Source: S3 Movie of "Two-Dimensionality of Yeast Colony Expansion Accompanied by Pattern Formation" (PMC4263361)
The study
The authors grow colonies of budding yeast (Saccharomyces cerevisiae, strain background Σ1278b) on agar plates with different agar and sugar concentrations. They compare cells with a functional FLO11 gene, which encodes a surface adhesin, with flo11Δ cells lacking it, and measure colony size, rim shape and surface appearance over time, alongside mathematical and physical models.

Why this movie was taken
It is part of the description of the colony surface during expansion. It follows one colony of FLO11 cells. There is a single panel: a round field on a black surround, in ordinary colour, with no fluorescent marker mentioned. In the paper's standard procedure, 0.5 µl of a dilute liquid culture is placed on the plate and incubated at 30°C. The agar and sugar concentrations, plate size, camera, frame interval, total duration and scale of this movie are not given, and no clock or scale bar is visible in the frames supplied.

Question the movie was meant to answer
As a FLO11 colony expands, what happens to its surface and outline, where, and does any arrangement on it change or stay the same over time?

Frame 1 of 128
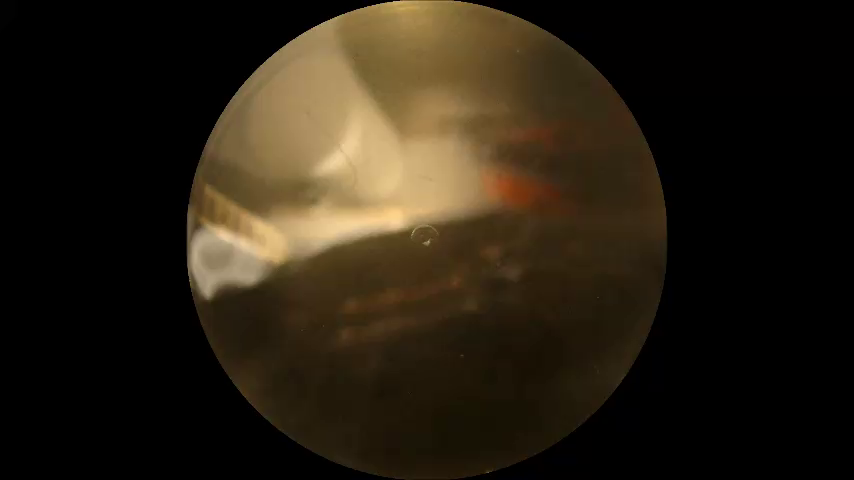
The system is a founding population of budding yeast on agar, still confined to a small patch near the middle of the plate. Its thin circular outline encloses an almost featureless surface, with no visible spokes, wrinkles or lobes. The outline could be the edge of the 0.5 µl inoculum or of a very young cell layer; one frame cannot separate them. The bright patch inside it is probably a glint, since the shiny agar mirrors the surroundings, so brightness does not report cell density here.

Yeast cells cannot swim or crawl. A colony widens because cells bud, push their neighbours outward and draw water and sugar from the agar beneath. In yeast colonies generally, cells at the rim have fresh medium ahead of them, while those in the interior deplete their supply. These FLO11 cells also carry Flo11, a cell-wall glycoprotein known to bind cells to each other and to affect their attachment to agar. Adhesion should make the colony behave more like a cohesive sheet, one that could buckle or fold if growth outpaces spreading.

The movie therefore tests whether the smooth surface and round rim persist as the colony invades the bare agar around it, and whether any pattern that appears is kept or rearranged.

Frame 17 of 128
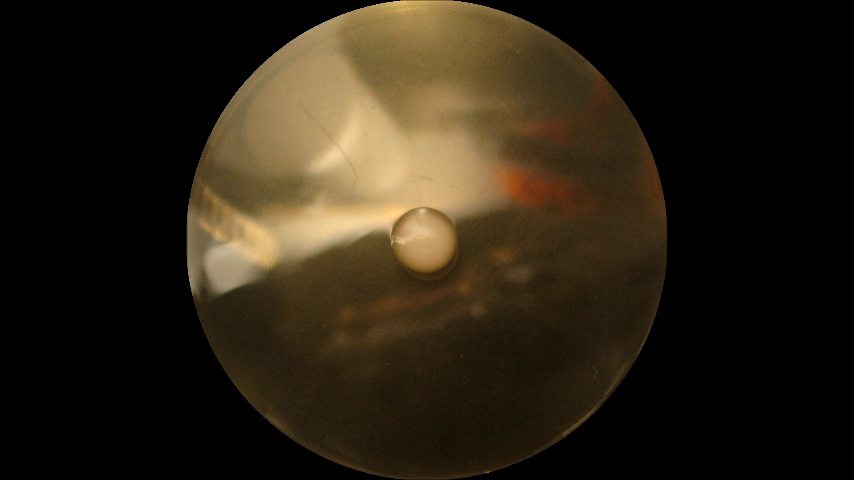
The founder cells have established a thick colony that is now spreading over bare agar. At first the patch hardly widened. Fine grains then appeared inside the original circle around frame 6, probably small clusters from separate founders, and by frame 9 they had merged into a translucent film. This makes the first outline most likely the footprint of the inoculum drop, settling the earlier ambiguity.

By frame 12 the film was an opaque, glossy dome: stacked cells scatter light, so the rising opacity reports thickening. The rim then moved outward at a nearly steady pace, and the colony is now about 2.5 times its starting width. Budding throughout a still well-fed young colony probably drives this, with cells pushing both upward and outward.

The rim is still round and the surface smooth, with no spokes or wrinkles. Having FLO11 is therefore not enough to pattern a colony this small; growth stress, adhesion or nutrient gradients may not yet be strong enough.

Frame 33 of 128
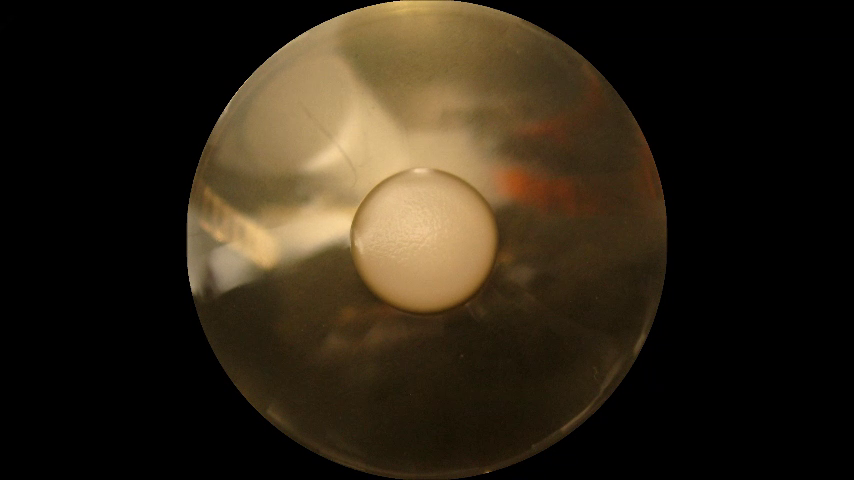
The FLO11 colony is starting to roughen at its surface while still expanding as a near-perfect disc. The surface is smooth until about frame 22. Faint relief then appears near the middle around frames 25–28, and by frame 33 it has become a fine network of short, irregular ridges across the central and upper surface. Cells bound to each other probably form a cohesive layer that crumples when growth adds material faster than it can spread. Uneven growth or surface drying could also contribute. The outer band looks smooth, so older regions may roughen first, but relief shows only where light glances off the surface, so the lower half may hide some.

The colony widens about 2.2-fold at a nearly constant rate. Equal budding throughout, as I suggested earlier, should make widening accelerate, so outward spread now more likely depends on a growing peripheral zone. The rim has no lobes, and the ridges show no radial order: surface texture has arisen before any change in outline.

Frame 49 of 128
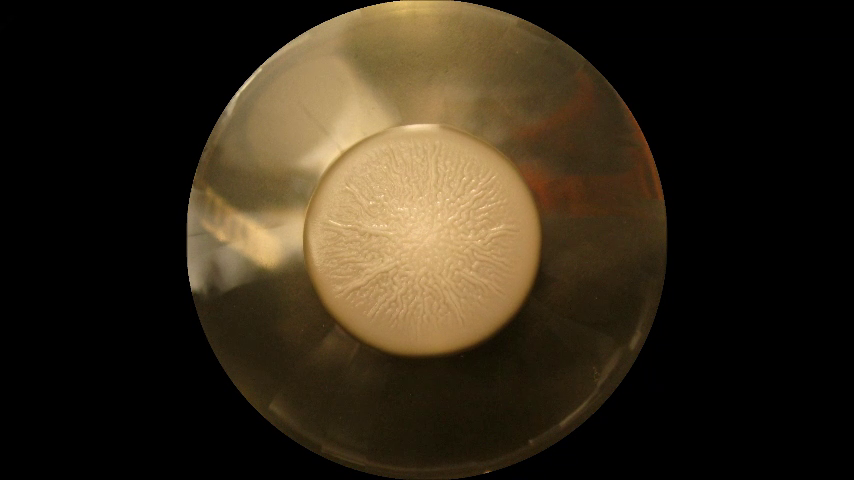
The FLO11 colony's irregular crumpling has become a radial pattern, with a few ridges growing into dominant spokes. Short ridges align outward from the centre by about frame 38 and encircle it by about frame 41. Several then thicken and lengthen, and the clearest keep their angular positions through frame 49, while finer, winding ridges persist between them and toward the centre.

Ridges form across the direction of compression, so radial ones suggest that the cohesive cell layer is squeezed around its circumference. Growth probably adds more circumference than the layer can accommodate flat, and folds that start early may then take up the excess. Outward flow of the interior is unlikely to align them: ridges near the centre hold their positions from about frame 38, and those farther out from about frame 42, while the rim moves on. Radial tension nearer the edge remains possible.

The colony widens about 1.6-fold, at its fastest pace so far. Because the interior stands still, this spread must come from a peripheral zone. Ridges form progressively farther out, and the smooth outer band shrinks from about two fifths of the radius at frame 42 to about a quarter; its cells are newer and perhaps wetter or less compressed. The rim is still nearly round, at most slightly flattened in places, so the spokes have formed before any clear lobes.

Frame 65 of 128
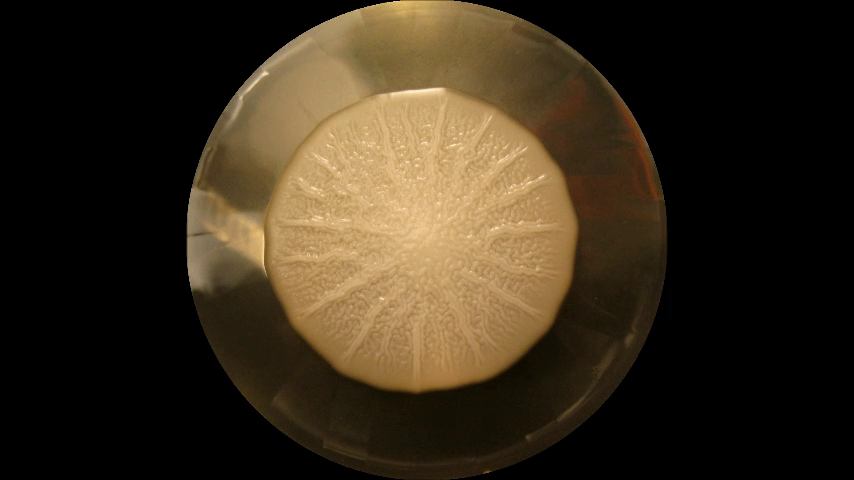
The FLO11 colony's spokes are now fixed tracks that lengthen at their tips, and the rim has begun to follow them. Inner spoke ends and junctions stay put while the edge advances (about 1.3-fold wider overall), again placing expansion in a peripheral zone. The advance is no longer at its fastest; by frame 65 it is roughly a quarter slower than before frame 49. Each spoke probably persists because cells newly added behind the rim buckle in line with an existing fold.

Between the spokes, radial order does not last. Ridges that first form pointing outward become taller and wind into a maze within about ten frames, while new radial ones appear nearer the rim. Cells pinned to the agar that keep budding would be squeezed radially as well as circumferentially, which could explain the change.

One new lower spoke arises differently: around frames 49–52 it appears inside the smooth band as a pale, straight-sided stripe and reaches the rim by about frame 61.

The round rim turns polygonal, clearly by frames 57–60. Several corners lie ahead of prominent spokes, with flatter edges between. Because the spokes came first, they may locally aid advance, perhaps by collecting cells or fluid, or the intervening sectors may lag. The frames cannot yet separate these.

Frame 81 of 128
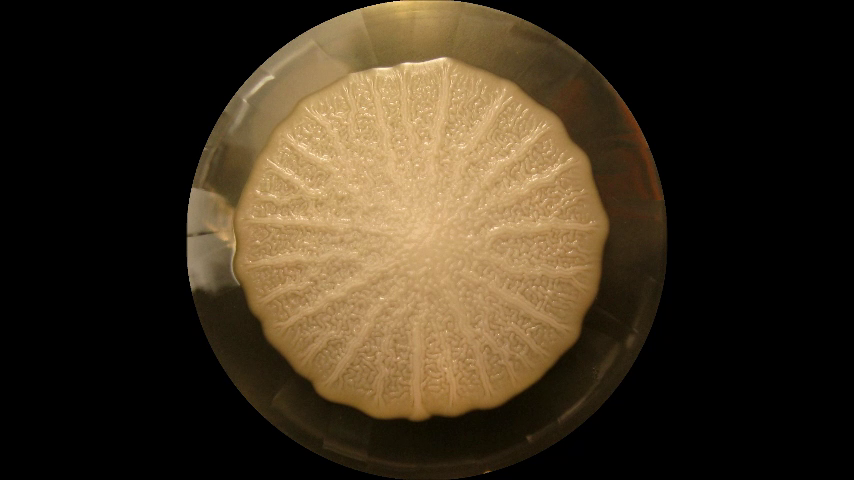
The FLO11 colony is turning its polygonal rim into shallow scallops as radial folding reaches closer to its growing edge. By frame 81 many prominent spokes point at outward corners, and several rim segments between them now curve inward. Every sector still advances, so these dips mark slower progress, not retreat. The repeated match, with spokes forming before their corners, strengthens the link between folding and outline, but cannot show whether spokes speed the edge or the sectors between them lag.

Overall the colony widens about 1.2-fold, but its rim keeps slowing, to about half its peak speed by frame 81; cells there may already be meeting scarcer sugar or water. Inner spoke junctions stay put and outer tips extend, again pointing to growth near the rim. The smooth outer band narrows by about 40%, roughly in step with the slowing rim. New layer may therefore need a similar time to start buckling, however fast the edge is moving.

Secondary spokes strengthen in the lower sectors and some tips fork, so the cells add folds as circumference increases, while older wrinkles between the inner spokes stay as they are. The pale lower spoke behaves differently: from about frame 69 its tip pushes out as a small knob, which flares sideways by frame 81 while its surface stays smooth.

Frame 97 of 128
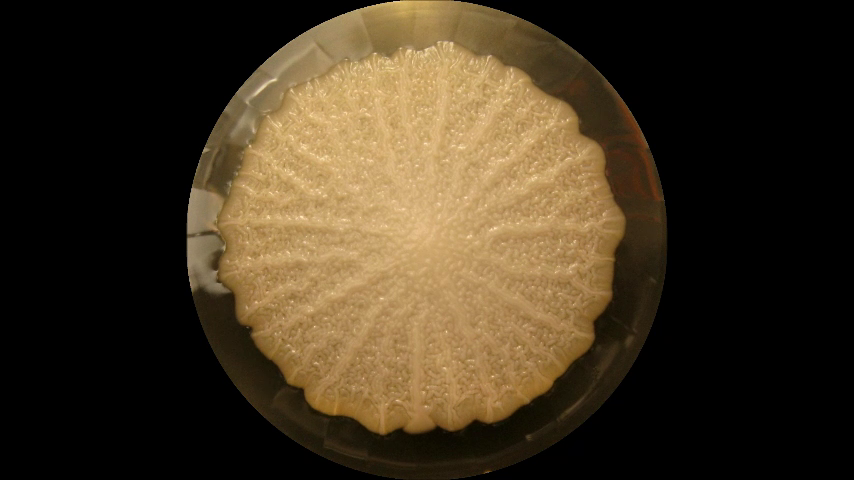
The FLO11 colony's spread falls to a small fraction of its peak speed while its outline becomes more deeply lobed. It widens only about 1.07-fold, with most of the gain in the first half, continuing a slowdown already under way. Sugar and water shared with a large colony are probably running short as the rim nears the edge of the imaged field, probably the plate wall; drying could also hold it back.

Shallow scallops sharpen into rounded lobes separated by notches, and finer teeth appear along the upper rim. Many lobes still cap established spokes; the thick lower spoke ends in a smooth, widening, fan-like bulge with a notch on either side. Cells or fluid accumulating at spoke tips could produce this, though lagging neighbouring sectors remain possible.

From about frame 89, thin ridges cross the formerly smooth rim, reaching the edge in many places by frame 97. Folding is thus catching up with slowing expansion. The interior is close to frozen: inner spokes keep their positions, and the wrinkles between them hardly change in arrangement, spacing or relief. Remodelling is therefore confined to the youngest, outermost layer, although thickening that leaves the wrinkle pattern unchanged would not show.

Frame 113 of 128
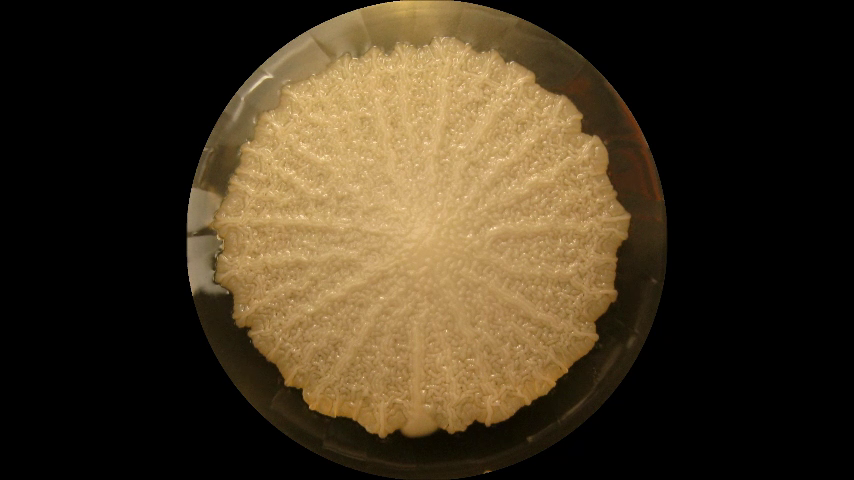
The FLO11 colony has almost stopped spreading, and its last smooth rim is folding into wrinkles. Overall it widens only about 1.01–1.02-fold, with most of the visible change before about frame 105. This fits cells at the rim running low on sugar or water. Any remaining growth in a layer that no longer advances would buckle it, though drying could also crease the rim.

Rounded lobes become angular and toothed as ridges reach the edge. Several spoke tips, clearest on the right, now project as points, typically advancing about twice as far as the notches between them. At this stage, lagging sectors thus help deepen the outline, without clear retreat.

The fan-like bulge at the lower spoke is the exception: it stays smooth while neighbouring rim wrinkles, and widens by about 15% as its tip moves out more than most of the edge. Its cells may be wetter and more loosely bound, or they may be a clonal sector with weaker adhesion, since the stripe behind it was straight-sided from the start; nothing here reports water content or Flo11. Inner spokes and their junctions keep their positions, so the older pattern outlasts expansion.

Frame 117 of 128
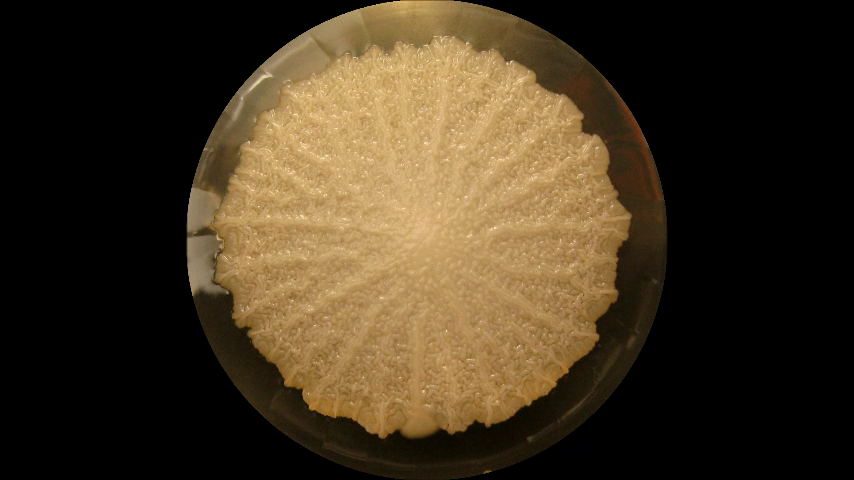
The FLO11 colony has nearly come to rest: over these four frames its outline, spokes and rim wrinkles stay the same within the small differences between neighbouring frames. Each lobe, notch and pointed spoke tip keeps its place, and the fan-like bulge at the lower spoke no longer swells measurably.

Rim folding has also slowed. Smooth patches between ridges, such as those in the large lobes at the upper right, remain unwrinkled, so the layer there is probably adding too little material to buckle further. This fits growth limited by sugar or water, although so short an interval cannot exclude slow growth or gradual drying.

The pattern's persistence without visible spreading shows that the folds do not need continued expansion to hold their shape. Cell-to-cell adhesion, probably including Flo11, and attachment to the agar could keep them in place, but this movie has no flo11Δ colony to test that.

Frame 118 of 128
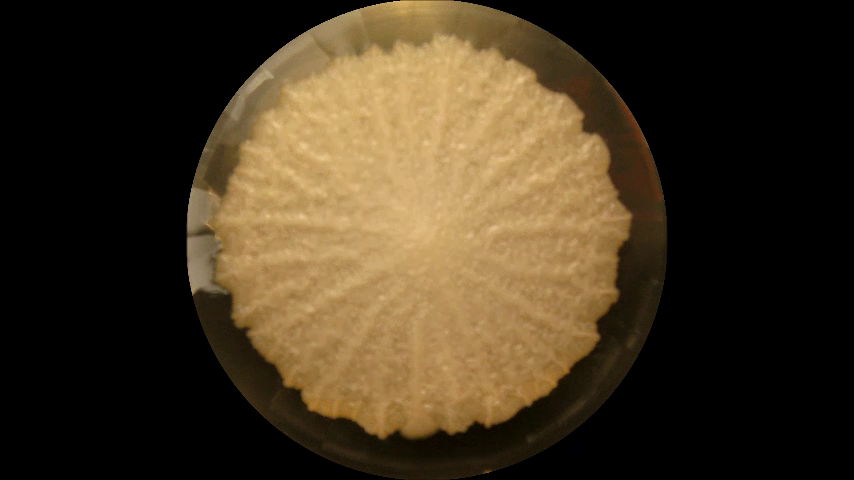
The FLO11 colony shows no real change in this single step. Its lobes, notches, pointed spoke tips and the fan-like bulge at the lower spoke all keep their places, and the main spokes still run from the same inner positions to the same corners.

The fine wrinkles between spokes seem to melt away, but the whole view, including the agar around the colony, has softened at once, so this is most likely lost focus or fogging and not the cell layer flattening. Real smoothing would require folds to relax or fill everywhere within one frame, and such a redistribution of material would probably also disturb the spokes or rim.

The colony therefore still appears to be at rest with its radial pattern intact. Whether the fine wrinkles or the smooth rim patches changed slightly cannot be judged from this frame.

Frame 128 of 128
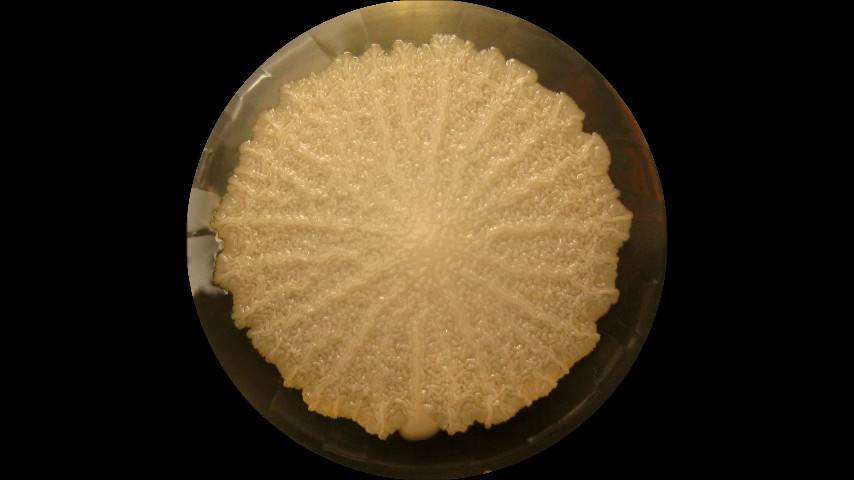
The FLO11 colony remains at rest, with its radial folds and lobed rim preserved to the end of the movie. Fine, worm-like wrinkles between the spokes are sharp again in frames 121–123, blur once more at frame 124 and then return in the same places, which confirms that their loss at frame 118 was defocus and not a flattening cell layer. The lobes, notches, pointed tips and inner spoke ends hold their places. The lower bulge stays smooth and gains no width; in the sharp frames its tip creeps outward slightly more than most of the rim, so a little growth or swelling may continue there.

Colony growth therefore leaves a lasting record: the sheet crumpled first, spokes then extended outward from fixed inner positions, and the rim became lobed largely in line with them. The simplest reading is that adherent cells buckled as growth outpaced spreading, and the pattern froze when expansion stalled, probably from limited sugar or water. Flo11's contribution, and whether spokes push the lobes or slower sectors create them, cannot be settled from this one colony.

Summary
Budding cells turn sugar and water from the agar into a layer that spreads over the plate. The founders filled the inoculum footprint by about frame 9, became an opaque dome by frame 12, and then spread as a smooth disc. Faint relief appeared near the centre around frames 25–28. By frames 38–44 it had gained radial order, and a few ridges became spokes. The simplest reading is that adherent cells form a cohesive sheet that buckles when growth outpaces spreading.

From about frames 38–46 the folded interior stood still while the rim advanced and spoke tips lengthened, so expansion came from a peripheral zone. Between spokes, new radial ridges wound into a maze within about ten frames and then froze. The rim became polygonal by frames 57–60, scalloped by frame 81 and deeply lobed by frame 97. Spread was fastest around frames 34–47, fell to half that speed by about frame 81 and almost stopped after about frame 100, probably through limited sugar or water, while wrinkles reached the rim. The colony ended about 15 times its starting width, with its pattern intact through frame 128.

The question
As this FLO11 colony expands, its surface crumples centrally, then organises into radial spokes separated by finer wrinkles. Its outline goes from round to polygonal to lobed, largely in line with spokes that formed first. Main spokes keep their angular positions and inner ends from about frames 49–57 onward. They extend outward, and new ones fill in as circumference grows. The spoke arrangement is thus conserved but added to, whereas the finer wrinkles lose their radial order soon after forming and only then become fixed.

The movie answers this descriptive question clearly: frames 33, 49, 65, 81, 97 and 128 show the sequence. It does not show the cause. Without a flo11Δ colony or stress measurements, Flo11's role and whether spokes drive lobes remain open.

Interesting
1. The lower spoke begins around frames 49–52 as a smooth, straight-sided stripe in the outer band, and its tip later flares into a bulge that stays smooth while neighbouring rim wrinkles. It may be a clonal sector with altered adhesion, or a fold holding wetter, loosely attached cells. Simple FLO11 silencing fits less well, because silenced cells bud off expressing daughters within about two divisions (PMC6308949). Confidence is high that it differs, low about why. Sampling it, regrowing the cells, sequencing FLO11 and using a Flo11 reporter would separate these.

2. The smooth outer band narrows from about frame 42 and disappears by about frame 97. From frames 57 to 89 its width divided by rim speed stays near 7–9 frames, as if new layer needs that long to thicken, adhere or dry before buckling. In yeast mats on softer agar the smooth rim is also the part that does not stick to agar, although its cells express Flo11 (PMC6308949). Confidence is moderate. Varying humidity, sugar and pH while measuring band width, rim speed and adhesion would test this.

3. Spokes precede corners and coincide with them more often than chance at frames 57–89; late on, tips advance about twice as far as notches. Folds might carry fluid or cells to the rim, or compressed sectors might lag. Confidence is high in the order, low in the mechanism. Cutting single spokes, tracking dye or fluorescent cells along them and measuring local rim speed would distinguish these.

